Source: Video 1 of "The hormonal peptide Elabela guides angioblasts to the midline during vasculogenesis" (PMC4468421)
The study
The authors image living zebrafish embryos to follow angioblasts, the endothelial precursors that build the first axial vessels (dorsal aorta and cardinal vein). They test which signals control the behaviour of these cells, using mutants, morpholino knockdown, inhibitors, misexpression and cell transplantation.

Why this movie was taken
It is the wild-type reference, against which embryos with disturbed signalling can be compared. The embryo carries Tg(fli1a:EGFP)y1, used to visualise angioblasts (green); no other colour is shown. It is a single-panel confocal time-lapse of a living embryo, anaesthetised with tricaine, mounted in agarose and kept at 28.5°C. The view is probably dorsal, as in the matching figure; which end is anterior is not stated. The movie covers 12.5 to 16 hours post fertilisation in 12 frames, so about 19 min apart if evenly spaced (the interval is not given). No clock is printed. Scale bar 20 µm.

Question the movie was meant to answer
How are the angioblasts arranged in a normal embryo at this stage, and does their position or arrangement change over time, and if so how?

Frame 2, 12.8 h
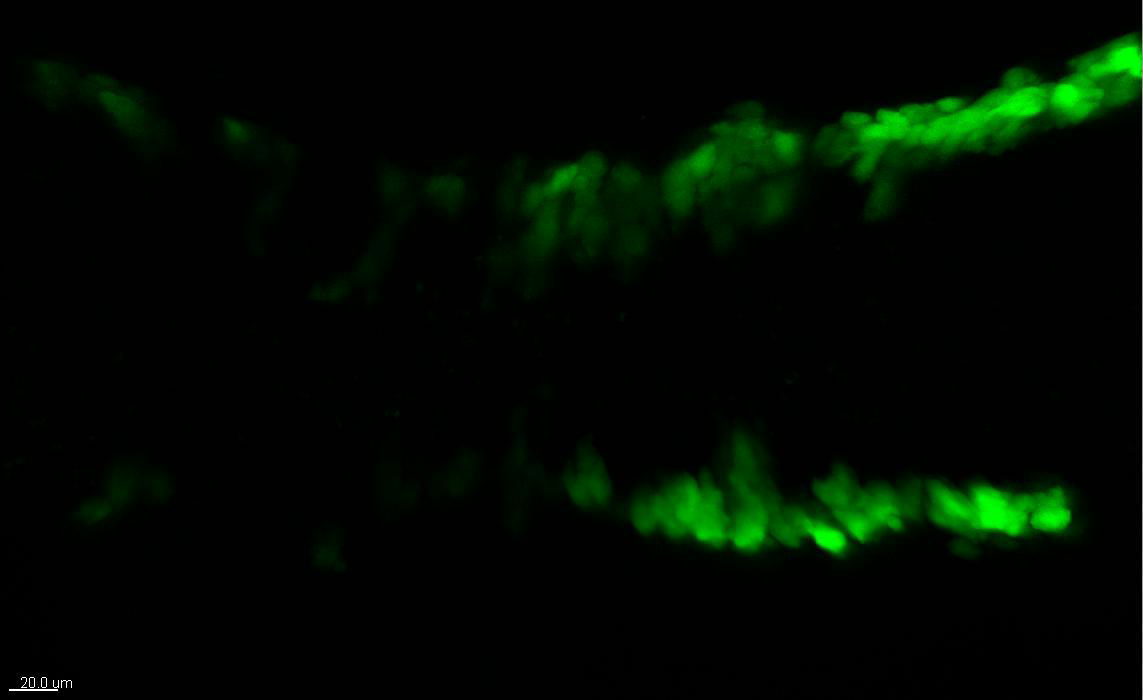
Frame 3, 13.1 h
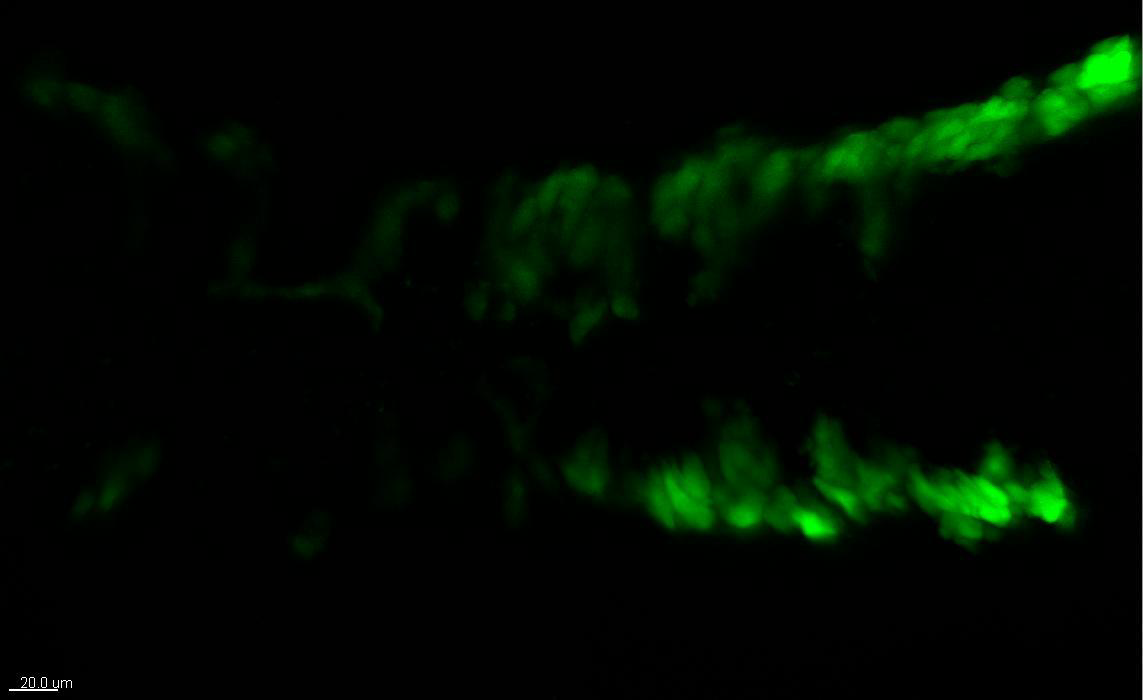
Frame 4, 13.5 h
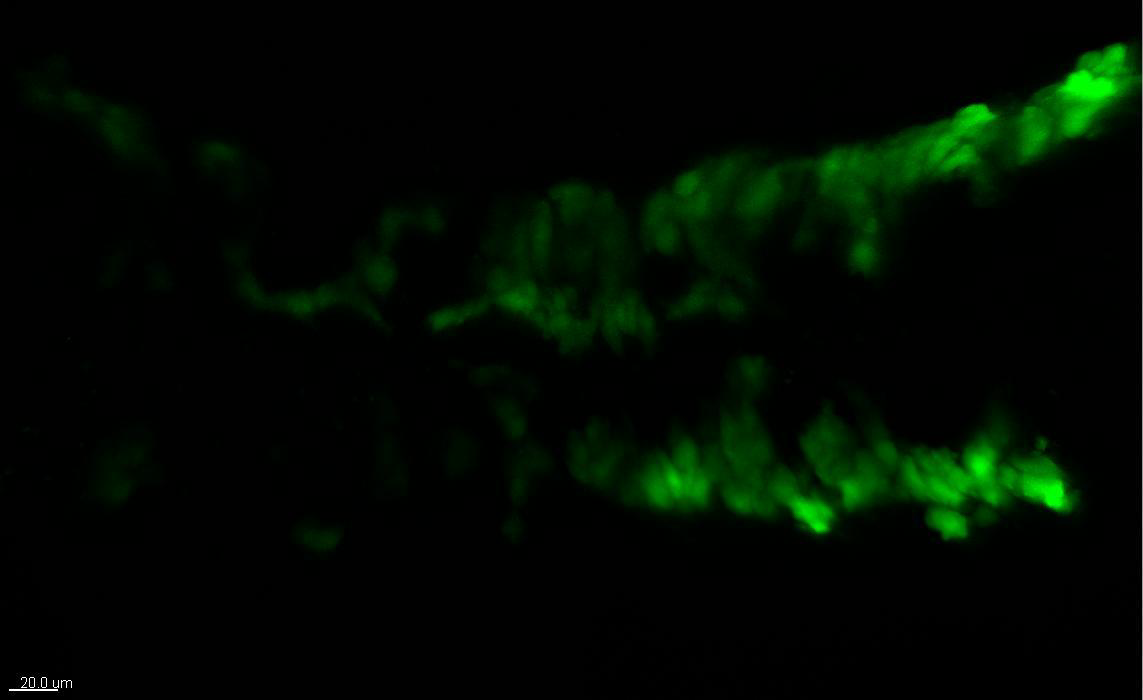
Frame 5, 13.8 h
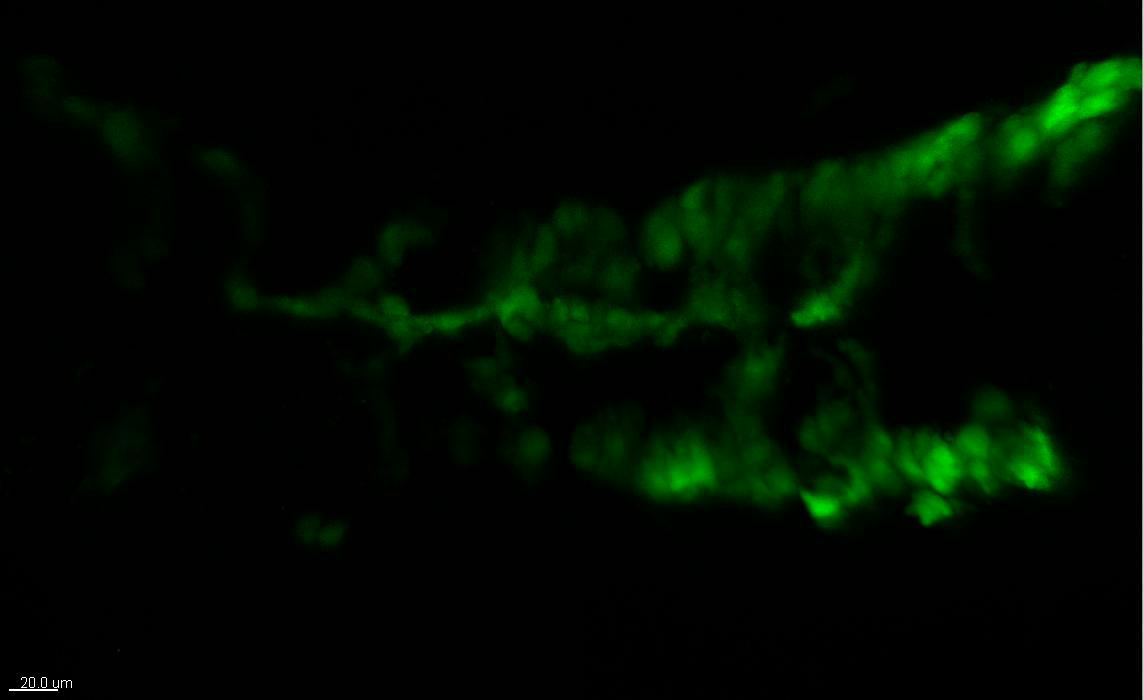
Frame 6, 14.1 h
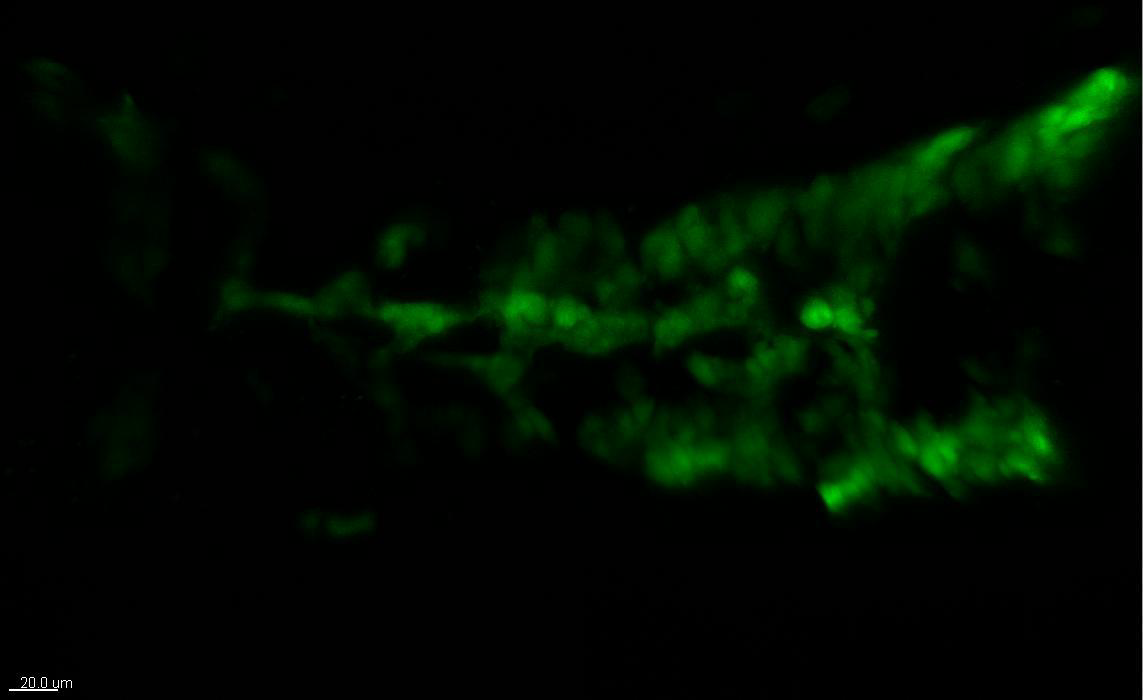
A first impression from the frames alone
Angioblasts leave in clusters spaced roughly one somite apart, and the occupied midline advances in steps. Seen: by 13.1 h the early sparse-half cells, two broad clusters and a slender finger lie at roughly regular spacing, about 45-55 µm by eye against the scale bar, and they extend in order toward the bright end. The boundary of the empty midline window barely moves between 14.1 and 14.4 h, then is bridged at 14.7 h. Known: somites in this period are of roughly that length and form about every 30 min at 28.5°C. Inference: release or passage may be gated segment by segment, by somite maturation or by corridors at somite boundaries. The opposite cord's fingers are less regular.

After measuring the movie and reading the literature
Vessel precursors move inward in somite-spaced streams
In zebrafish embryos the cells that will build the first blood vessels leave their side bands in separate streams roughly one body segment apart, but neither a fixed link to segment boundaries nor a clock-like stepwise filling of the midline is shown by these movies.

Before the first axial vessels form, angioblasts lie in two bands beside the somites and then move to the midline. The first reader saw the upper band leave in clusters about a somite apart, and the midline fill in steps. The decisive tests come first: locking of streams to somite boundaries was run and not established, and fast sampling or disturbed segmentation is not available here.

Clusters are seen. In frame 3 five features are 55-75 µm apart, mean 64 µm, but an automatic count splits the broad second cluster. The other wild-type movie, with labelled nuclei, also has separate streams. So the pattern holds in 2 of 2 embryos.

In the nuclear movie, somite boundaries can be read by eye as dark lines. Streams lie within a fifth of a somite of a boundary in 3 of 5, 4 of 7 and 4 of 7 cases in frames 5, 6 and 7, where chance gives 40%. No frame shows locking over all streams. The five beside formed somites reach p = 0.03 in frame 7 only, and modest boundary error removes it. Preference for boundaries is therefore a suggestion.

Figure 2A adds spacing, not position. In two panels with one Apelin receptor knocked down, late cells form rungs; 8 of 10 gaps are 53-63 µm, some matched across the midline. The ela mutant panel is irregular, and notochord mutants show no ladder. The cause is open: physical lanes, segmental ela from somites, or groups already present in the cords.

The steps are weaker. In the main movie the front gained 69, 46, 7 and 7 µm before the gap closed from both sides. This single pause appears in 6 of 9 settings. In the nuclear movie the foremost front gains 0.87, 1.02 and 0.55 somite per roughly 15 min, faster than somites form, while the contiguous front gains 0.14, 0.69 and 1.17. Progress is uneven, with islands landing ahead, but there is no evidence for a segment clock.

The source already says angioblasts migrate between the somites and marks the streams in Figure 1C-E. PMC8863375 shows that somite maturation permits migration in anterior-to-posterior order. Only the spacing, and the uncommented ladder, were not found in the passages read. A boundary label with 2-min sampling, in normal and segmentation-defective embryos, would settle lanes and timing.

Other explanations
(1) Streams spaced by clumping or gaps already in the cords, with no boundary lanes (about 35%). For: all-stream phase tests fail; frame 1 already has cord gaps; etv2 staining at 13.5 hpf shows spaced groups anteriorly, in controls. Against: left-right matching rungs in Figure 2A.
(2) Segmental attractant: ela is expressed in somites as well as notochord (Figure 3B arrows; faint periodic spots at 12 hpf, Figure 2-figure supplement 1D). Could place streams without a physical corridor; not separable here; about 15%, overlapping the main explanation.
(3) Clock-gated release, one segment per somite cycle (about 15%). For: main-movie mean front speed, frames 3-7, about 32 µm per 19 min, near one somite per 30 min (inference); in the nuclear movie the foremost front slows later. Against: drift-corrected foremost front gains 0.87, 1.02, 0.55 somite per frame (frames 4-7), about 15 min each (inferred from 12 and 15:15 hpf labels), faster than the clock. The contiguous front gains 0.14, 0.69, 1.17: uneven, so I cannot say progress is smooth. Islands land ahead of the filled region (frame 6: 0-673 and 810-900 px).
(4) Midline pause is sampling, threshold and field edge (about 60% for that part). For: one event, 6 of 9 settings, two-sided closure. Against: clear in most settings.

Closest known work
PMC4468421 (source, opened): same route "between the somites" and streams in Figure 1C-E; no spacing or timing analysis found. PMC8863375 (opened in passages), the nearest: anterior-to-posterior arrival follows somite maturation, which opens a midline cavity under the notochord; migration fails in tbx16 mutants; 5th and 12th somite levels differ. Same: somite maturation permits passage, anterior first. Different: no one-stream-per-somite pattern in the passages read. PMC8821593 (opened in passages): presomitic Erk boundary jumps about 50 µm per cycle, used only as a length guide. PMC10495111 appeared in searches, not opened. Jin 2005 and Kohli 2013, cited in PMC8863375, not opened. Left as possibly new: only the approximate spacing and the ladder in partial receptor loss.

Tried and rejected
Automatic boundary detection gave too many dark lines, so boundaries were read by hand. Edge peak finding gave spurious peaks in sparse regions. Locking of all streams: rejected at p = 0.15-0.58 in frames 5-7; frame 4 upper side p = 0.15 (n = 3). Locking beside formed somites: only 1 of 3 frames below 0.05 and not robust to boundary error. My earlier wording that no standstill occurs in the nuclear movie is narrowed: the foremost front does not stop in frames 4-7, but the contiguous front gains only 0.14 somite between frames 4 and 5. Morphant finger spacing, 139-274 px in the last frame on the upper side, could not be converted as no scale bar was found; nor was one found in the nuclear movie.

